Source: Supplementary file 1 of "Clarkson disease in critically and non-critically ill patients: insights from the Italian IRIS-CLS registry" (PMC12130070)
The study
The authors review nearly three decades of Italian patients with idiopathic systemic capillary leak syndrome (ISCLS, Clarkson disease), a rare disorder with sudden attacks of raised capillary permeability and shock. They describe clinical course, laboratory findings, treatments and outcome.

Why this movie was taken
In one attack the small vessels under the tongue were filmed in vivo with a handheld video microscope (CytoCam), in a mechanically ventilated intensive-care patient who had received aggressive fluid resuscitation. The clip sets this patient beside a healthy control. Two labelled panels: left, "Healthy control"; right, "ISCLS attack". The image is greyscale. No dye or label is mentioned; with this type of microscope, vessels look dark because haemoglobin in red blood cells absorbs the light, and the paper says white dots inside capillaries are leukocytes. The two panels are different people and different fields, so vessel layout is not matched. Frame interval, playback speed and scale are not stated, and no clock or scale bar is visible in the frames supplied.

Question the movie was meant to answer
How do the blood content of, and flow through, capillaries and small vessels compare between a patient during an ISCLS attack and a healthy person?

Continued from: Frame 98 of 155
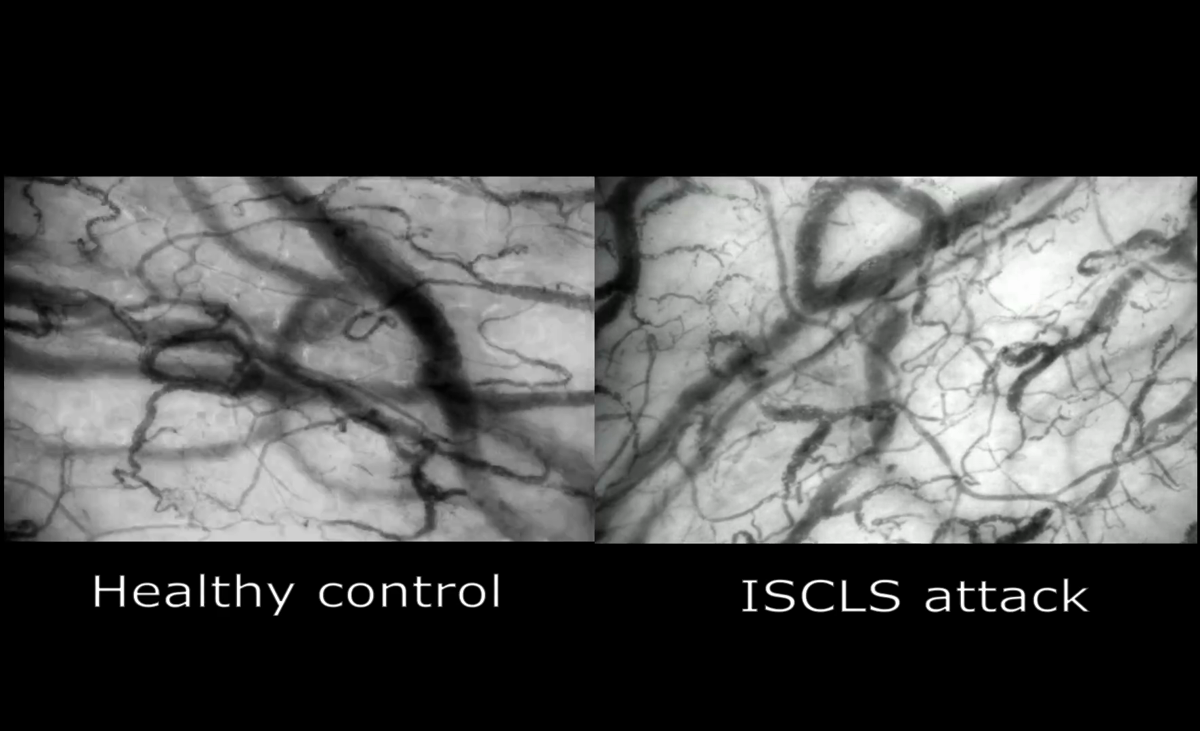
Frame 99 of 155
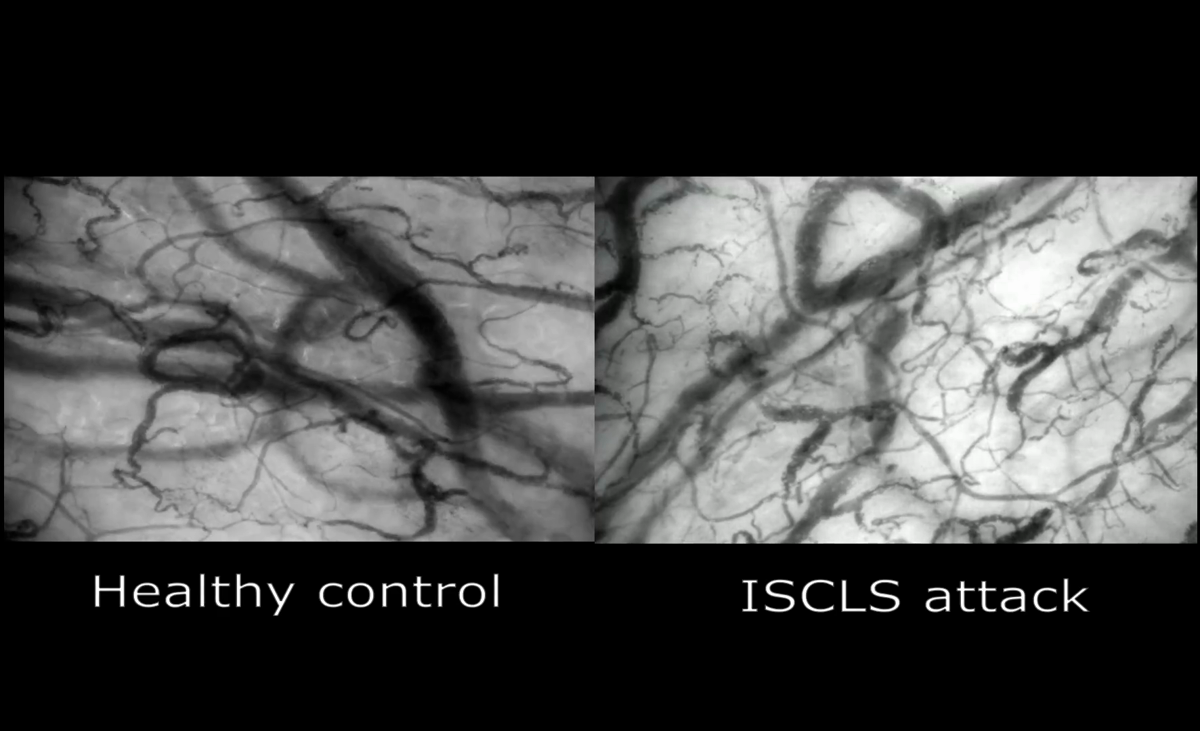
The healthy person's wavy capillary starts to refill in this single step. Red cells show again in its upstream part, while a pale stretch remains nearer the dark trunk it feeds. A gap lasting a few frames is therefore part of normal red-cell traffic rather than lasting closure.

The mucosa darkens again and the vessels darken with it, reversing the earlier lightening. The looped vessel, tortuous branch and side capillary keep their course and width, so this reversal supports illumination rather than blood being pressed out and returning.

Fine capillaries around the loop look slightly more continuous, but red cells need not have just entered them, because the whole panel is redrawn at once. Movement can be trusted where a gap keeps a consistent course over several frames, as in the wavy capillary, but not from one change in grain.

The patient's gap in the U-shaped capillary moves on by less than one capillary width, while the interrupted capillaries and well-filled larger vessels look the same.

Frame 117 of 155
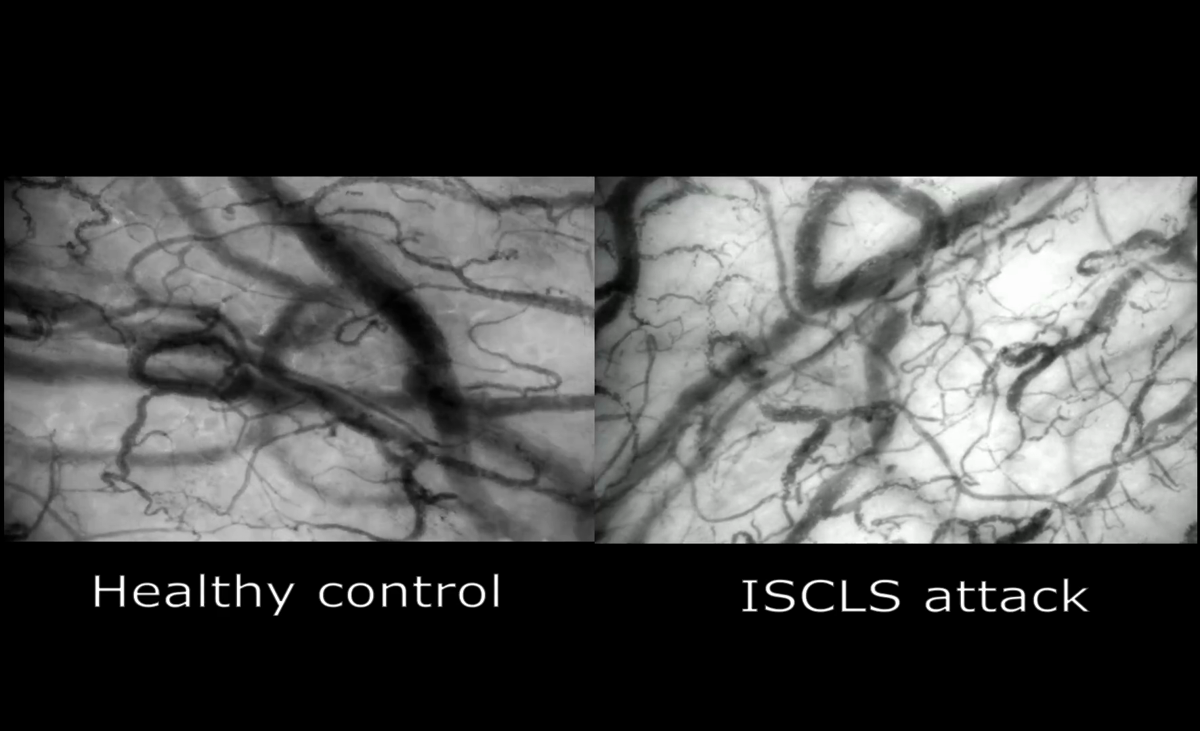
The healthy person's capillaries keep exchanging red cells and pale gaps until the recording itself restarts. The wavy capillary has refilled by about frame 104. A further gap crosses a fine capillary near the lower edge between about frames 101 and 106, again at about two capillary widths per frame, and another passes along the short vessel overlying the broad venule-like one.

At frame 117 the whole healthy field jumps back to its arrangement in frame 1, including the position of the looped vessel and the hairpin capillary. This is the same clip starting again, not a tongue movement or vascular response. The slow drift of earlier frames had moved superficial and deep vessels slightly unequally, as tissue sheared under a probe would; the restart simply resets it.

The patient's recording does not restart. Its gap finishes its passage around the U-shaped capillary near frame 114, after taking almost thirty frames, and another begins to cross the short wavy capillary. The gap entering the second coarse limb keeps decelerating. Capillary delivery therefore continues during the attack, but slowly and unequally between branches.

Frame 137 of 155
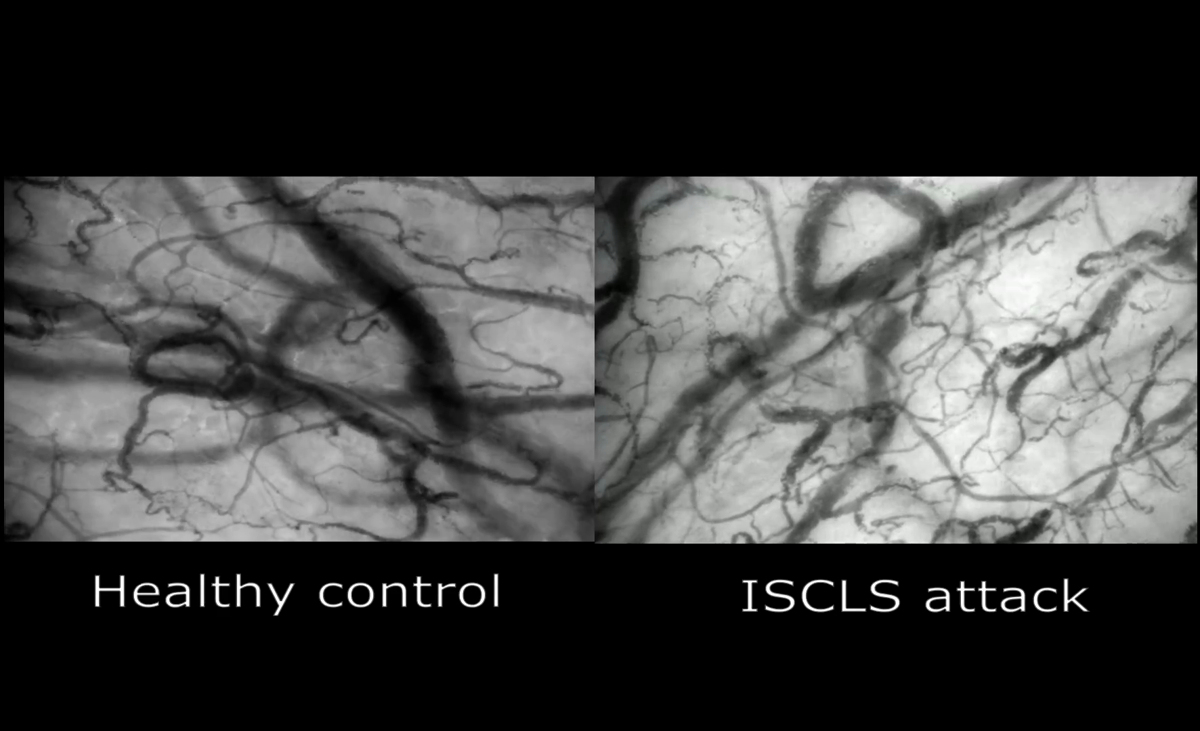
The healthy panel is repeating frames 2–21, so its returning features are the same blood passing, not an independent confirmation. In that replay, below the looped vessel and its neighbouring trunk, a fine capillary keeps a near-continuous red-cell column while the hair-thin branches meeting it stay much fainter, with scattered dark points. Those points are probably single red cells or pairs separated by plasma. At a branch point, red cells tend to enter the daughter with the higher flow, and the slower one can carry mostly plasma (PMC5114676). Something similar could explain this contrast, although narrower or deeper vessels would also look paler, and I cannot tell whether blood divides or converges here.

The patient's panel is still new. A pale gap enters a long capillary and reaches one end of its course at about one capillary width per frame, while another follows a curved capillary somewhat more slowly. Flow persists in these branches even as neighbouring interrupted vessels show none that I can follow. Uneven filling is therefore not peculiar to the patient; its slow traffic and lasting interruptions are the more useful difference.

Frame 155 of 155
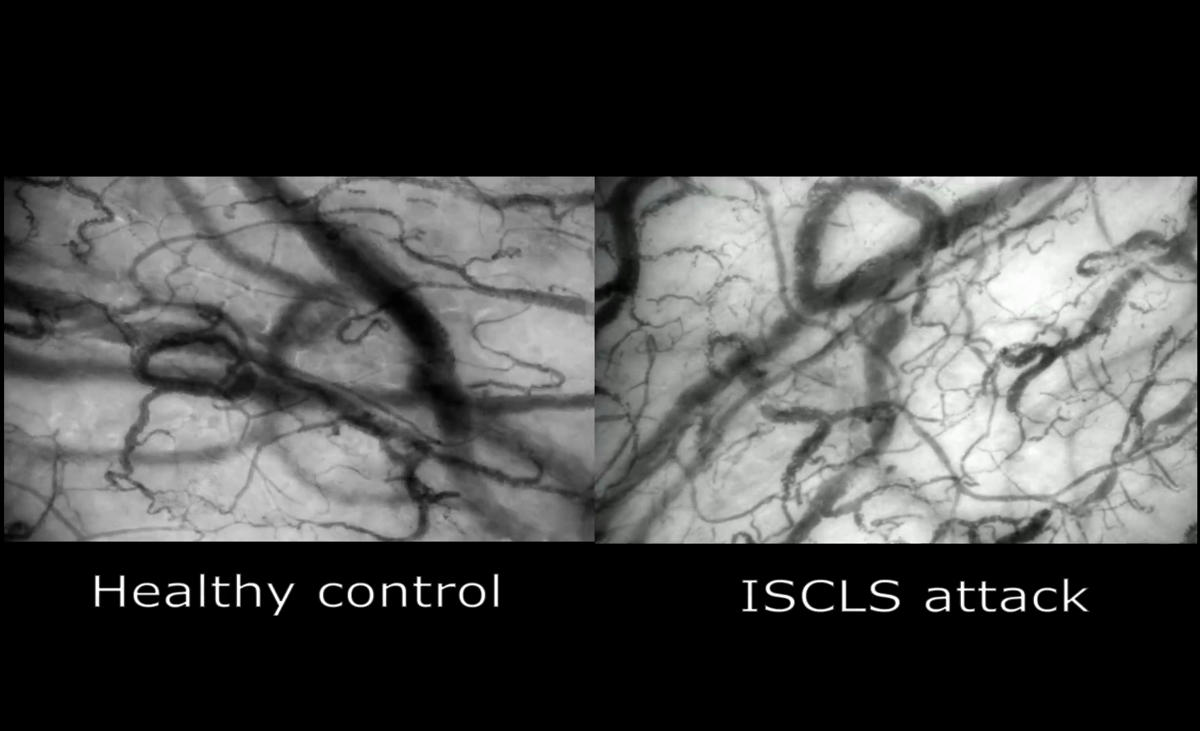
The patient's mucosa is still perfused at the end of the clip, but slowly and unevenly. Pale gaps cross the short wavy capillary at nearly its own width per frame, while the gap that entered the second coarse limb has almost stopped advancing. The first limb showed the same slowing, so blood loses speed as capillaries open into these wide, granular venules. That is expected in any widening vessel; leukocytes touching the wall or clumped red cells could add to it. The beaded chain keeps the pattern it had at the start, as stalled red cells would, though a kinked vessel remains possible.

The healthy panel is repeating frames 22–39 and adds no new observation. In the material already seen, gaps crossed its thin capillaries at about two to four widths per frame, against at most about one in the patient.

Fluid resuscitation may have helped keep the patient's larger vessels full. The leak itself is invisible, because escaping plasma contains no haemoglobin. Equal playback rate and magnification are not documented, so the difference in speed holds as displayed and cannot be given in real units.

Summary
Sublingual capillaries exchange oxygen and fluid with the mucosa, and venules collect their blood. Because haemoglobin gives the contrast, the movie shows red-cell columns, not plasma or vessel walls. In other work, ISCLS attacks breach the endothelial barrier; the resulting plasma loss concentrates the blood, while resuscitation can dilute it again.

Flow is visible in both people as pale bodies, leukocytes or plasma gaps, carried between red cells. The healthy person's pass through thin capillaries quickly (frames 11–19, 34–42, 55–64, 70–77, 95–104), and a capillary that briefly loses its column refills within a few frames. The patient's move slowly and very unequally: a gap takes nearly thirty frames to round one U-shaped capillary (frames 86–114), while beaded fine segments hardly change throughout. Larger vessels stay filled in both.

The healthy clip restarts at frame 117, so frames 117–155 repeat frames 1–39 and the sideways jump there is not biological. Its lightening and darkening (frames 90–99) fit illumination. Granular columns appear in both people, so texture alone does not distinguish disease.

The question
The movie answers this for both blood content and relative flow as displayed. The patient's sampled mucosa has not emptied: larger vessels hold red cells, and many capillaries carry moving gaps. Measured against similar capillary calibres, gaps cross about two to four capillary widths per frame in the healthy person's thin capillaries, but only about 0.6–1.0 in the patient's clearest ones; in some wider vessels the patient's creep at a tenth of a vessel width per frame. Flow during the attack thus looks slower and more heterogeneous, not stopped. If the panels were played at different rates, the comparison between people would change, but the patient's unequal branches would not. Unmatched fields, one person per side, fluid treatment and ventilation prevent attributing the difference to ISCLS alone.

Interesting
First, pale bodies in the patient slow sharply where thin capillaries open into dark, granular limbs: about sixfold near frame 28, and almost to a stop in a second limb by frame 140. The limbs are probably postcapillary venules. Widening alone could explain this, but such slowing is also used to recognise rolling leukocytes (PMC9493019). I am confident of the slowing, less so of its cause. Labelled leukocytes, with diameter and velocity measured at the same junction during attack and recovery, would test it.

Second, the patient's beaded chain of fine vessel segments persists from frame 1 to 155 beside capillaries with moving gaps. Stalled red cells, plasma-rich flow, glycocalyx damage or blockage could contribute, and a kinked or defocused vessel could mimic them. I am moderately sure of little movement, not of its cause. Focus stacks with raw high-speed video would separate stalling from shape.

Third, the healthy person's faint, broken-looking mesh is perfused: a gap crosses it into the zigzag capillary in eight frames (70–77), and the wavy capillary loses and regains its column (95–104). Normal sparse filling may therefore be brief and mobile, whereas the patient's lasts. Unequal red-cell splitting at branches (PMC5114676) could contribute to both. I have moderate confidence; counting red cells through junctions before and after a local vasodilator would test it.

